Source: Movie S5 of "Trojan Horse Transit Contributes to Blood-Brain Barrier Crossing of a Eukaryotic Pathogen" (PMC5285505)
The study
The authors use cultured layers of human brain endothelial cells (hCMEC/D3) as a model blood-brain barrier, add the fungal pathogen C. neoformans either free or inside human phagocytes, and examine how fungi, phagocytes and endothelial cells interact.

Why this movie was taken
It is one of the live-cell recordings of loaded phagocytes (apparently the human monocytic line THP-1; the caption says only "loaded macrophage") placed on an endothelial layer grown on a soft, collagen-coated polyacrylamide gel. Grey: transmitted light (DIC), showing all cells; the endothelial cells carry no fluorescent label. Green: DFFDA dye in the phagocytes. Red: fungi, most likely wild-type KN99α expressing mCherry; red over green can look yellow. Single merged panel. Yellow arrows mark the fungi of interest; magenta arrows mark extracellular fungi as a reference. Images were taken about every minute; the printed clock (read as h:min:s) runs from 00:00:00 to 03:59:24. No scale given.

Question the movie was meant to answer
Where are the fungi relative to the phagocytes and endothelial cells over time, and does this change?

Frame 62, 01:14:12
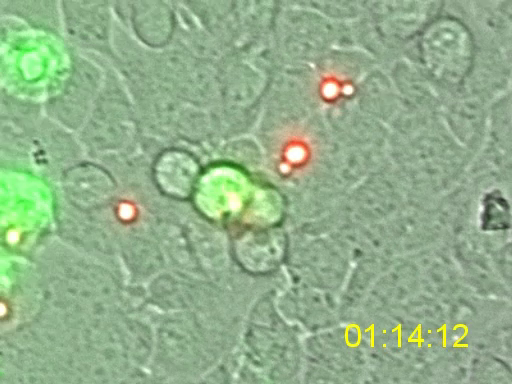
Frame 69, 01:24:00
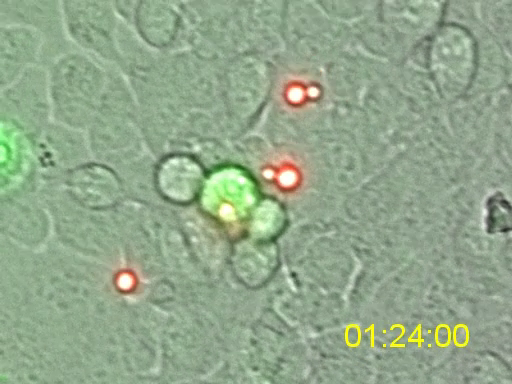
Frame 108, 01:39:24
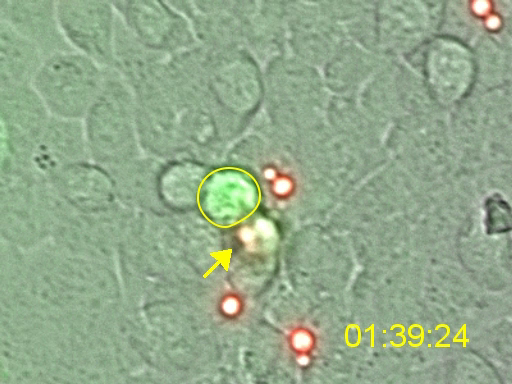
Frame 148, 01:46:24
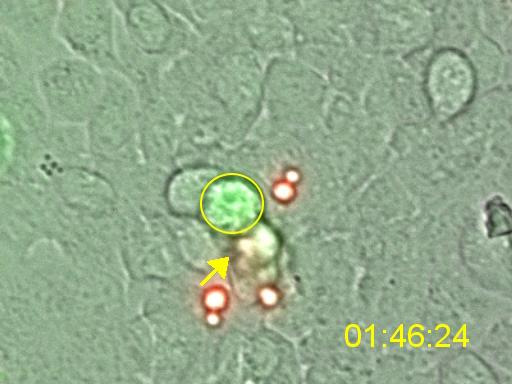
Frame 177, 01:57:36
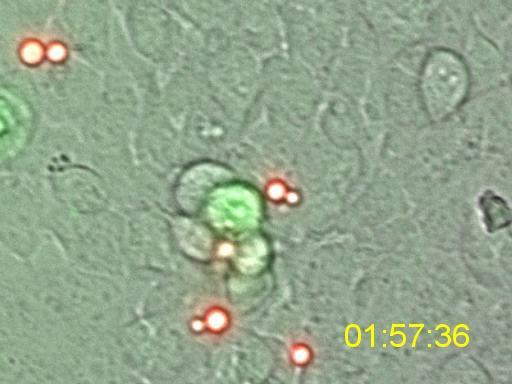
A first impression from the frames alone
Selective, temporary DFFDA in two domes brackets fungal release. The nearer dome gains DFFDA from about 01:05:48 and is clearly labelled by 01:12:48-01:14:12. The lower dome gains a little from about 01:28:12, and both lose most of it between 01:57:36 and 02:03:12. The far-side dome touches the same bright phagocyte but never shares the gain, so symmetric glow is unlikely. Possible processes are a phagocyte lobe that guides the fungus and withdraws, transient cytoplasmic continuity, or uptake of phagocyte membrane (trogocytosis). The movie cannot separate these.

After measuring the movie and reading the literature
Dyed immune-cell tongue moves as fungus leaves
In one filmed cell, a dim dyed tongue spread from an immune cell across two neighbours as a fungus left its main body, and then shifted sideways rather than vanishing, which leaves it unclear whether the fungus had really passed into another cell.

This concerns one phagocyte and one event. The decisive tests, confocal sections with a membrane label for each cell type and photobleaching, cannot be run on this single-plane merged movie. What follows separates what was seen from what is inferred.

A dyed phagocyte sits among round undyed cells that look like rounded endothelial cells. The first reader saw dye appear in two of them as a fungus left the phagocyte body, and then disappear.

The gain is real in 2 of 3 domes. With the grey image removed, the near dome rises from about 0.2 of body signal to 0.4-0.5 by frames 60-62. The lower dome rises from about 0.05 to 0.15-0.33 from frame 72. The far dome stays at 0.04-0.12. Earlier, up to frame 50, the body had a halo that was brighter opposite the near dome. Free fungi give no green in the windows that could be sampled.

The loss is better described as a move. At frames 177-179 both domes fall sharply, but the green shifts into the adjacent gap: its peak direction goes from 10-30 to 50, 70, 90 and 110 degrees. Integrated signal relative to body is 0.43 in frame 177 and 0.42 in 181. That sum is sensitive to background, and the peak does fall from 0.42 to 0.30, so some spreading or dimming also occurs.

The best reading is a motile phagocyte lobe (about 0.7). It joins the body and spans both domes across their border. Bound dye left in recipient cells would not be expected to go in two frames. Similar lobes are seen by eye in 2 of 5 other movies, but none shows the whole event. The lobe is ordinary in kind: THP-1 cells send pseudopods beneath endothelium (PMC6051341), and Fig 5D shows a monocyte leg there. Against it, the green fits the near-dome outline at frames 60-66. Guidance of the fungus is not supported: the two directions differ by 25-65 degrees in several frames.

The lobe bears on what this movie is used to show. The paper presents transfer to an endothelial cell, and the passages read do not mention the lobe. Green at the fungus is about a third of body in frames 179-190, against about a tenth at rotated positions. That shows overlap with the lobe, not containment. The fungus is not at the lobe's brightest part, no free-fungus control qualified in that window, and the late signal is near background. I put the reading that the fungus was still in or against the phagocyte at 0.3. It is a reason to question this one recorded event, not a claim about transfer in general.

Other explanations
1. Glow, focus drift or scattering as the whole explanation (about 0.1). For: widefield, blurred edges, halo in frames 33-47, mirror ROI brighter than the near dome before frame 50. Against: later directionality, dark far dome, sideways shift.
2. Red-to-green bleed or DIC brightness (about 0.02). Against: free-fungus rings -2 to -4 in 4 windows (19, 7, 4 and 70 rings), +1 in a fifth with one ring; none qualified in frames 173-190. Rounded cells +3 to +5.
3. Cytoplasmic continuity filling the domes (about 0.08). For: outline match, frames 60-66. Against: DFFDA-SE is amine-reactive and should largely stay bound (established knowledge); signal falls within two frames and appears outside both domes. Return flow was not tested.
4. Trogocytosis or lasting uptake (about 0.04). Against: the same rapid fall.
5. Near dome is a phagocyte bleb (about 0.06). For: neck looks open at 58-64. Against: dome visible with little dye at 47-50.

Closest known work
Nearest opened for the lobe: PMC6051341, THP-1 cells put one or several pseudopods beneath endothelial (HUVEC) monolayers under flow. Same cell line and kind of protrusion; no fungus.
Nearest opened for the fungal event: PMC1976318, macrophage-to-macrophage lateral transfer of Cryptococcus, donor moving underneath the recipient. Different recipient; no dyed lobe in the passages read.
PMC5285505 (source, opened): same movie; lobe not mentioned in passages read.
PMC4786427 (opened): bacteria and cytosolic dye pass together between macrophages; here the dye leaves the domes.
PMC1988836, PMC9302974, PMC6734394, PMC8437435, PMC9358840, PMC2912387: title and opening only, not opened.
Left as new: one recorded case of such a lobe spanning two neighbours while a fungus leaves the phagocyte body, and the doubt it casts on this one transfer call.

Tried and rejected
Symmetric halo as the whole cause: rejected by angular profiles and the far dome, though a halo dominates before frame 50. Bleed-through: rejected with free fungi, but no ring qualified in 173-190. False green from bright DIC: rejected with unlabelled rounded cells. Bleaching as cause of loss: body falls only 55 to 52 over 177-181. 'Temporary' dye: reworded as relocation, with the caveat that integrated signal is background-sensitive. Guidance of the fungus: dropped, as directions mostly disagree. Mirror and rotated ROIs sometimes overlap other cells, the body or drawn marks; frames 76-171 are mostly repeats with annotations.

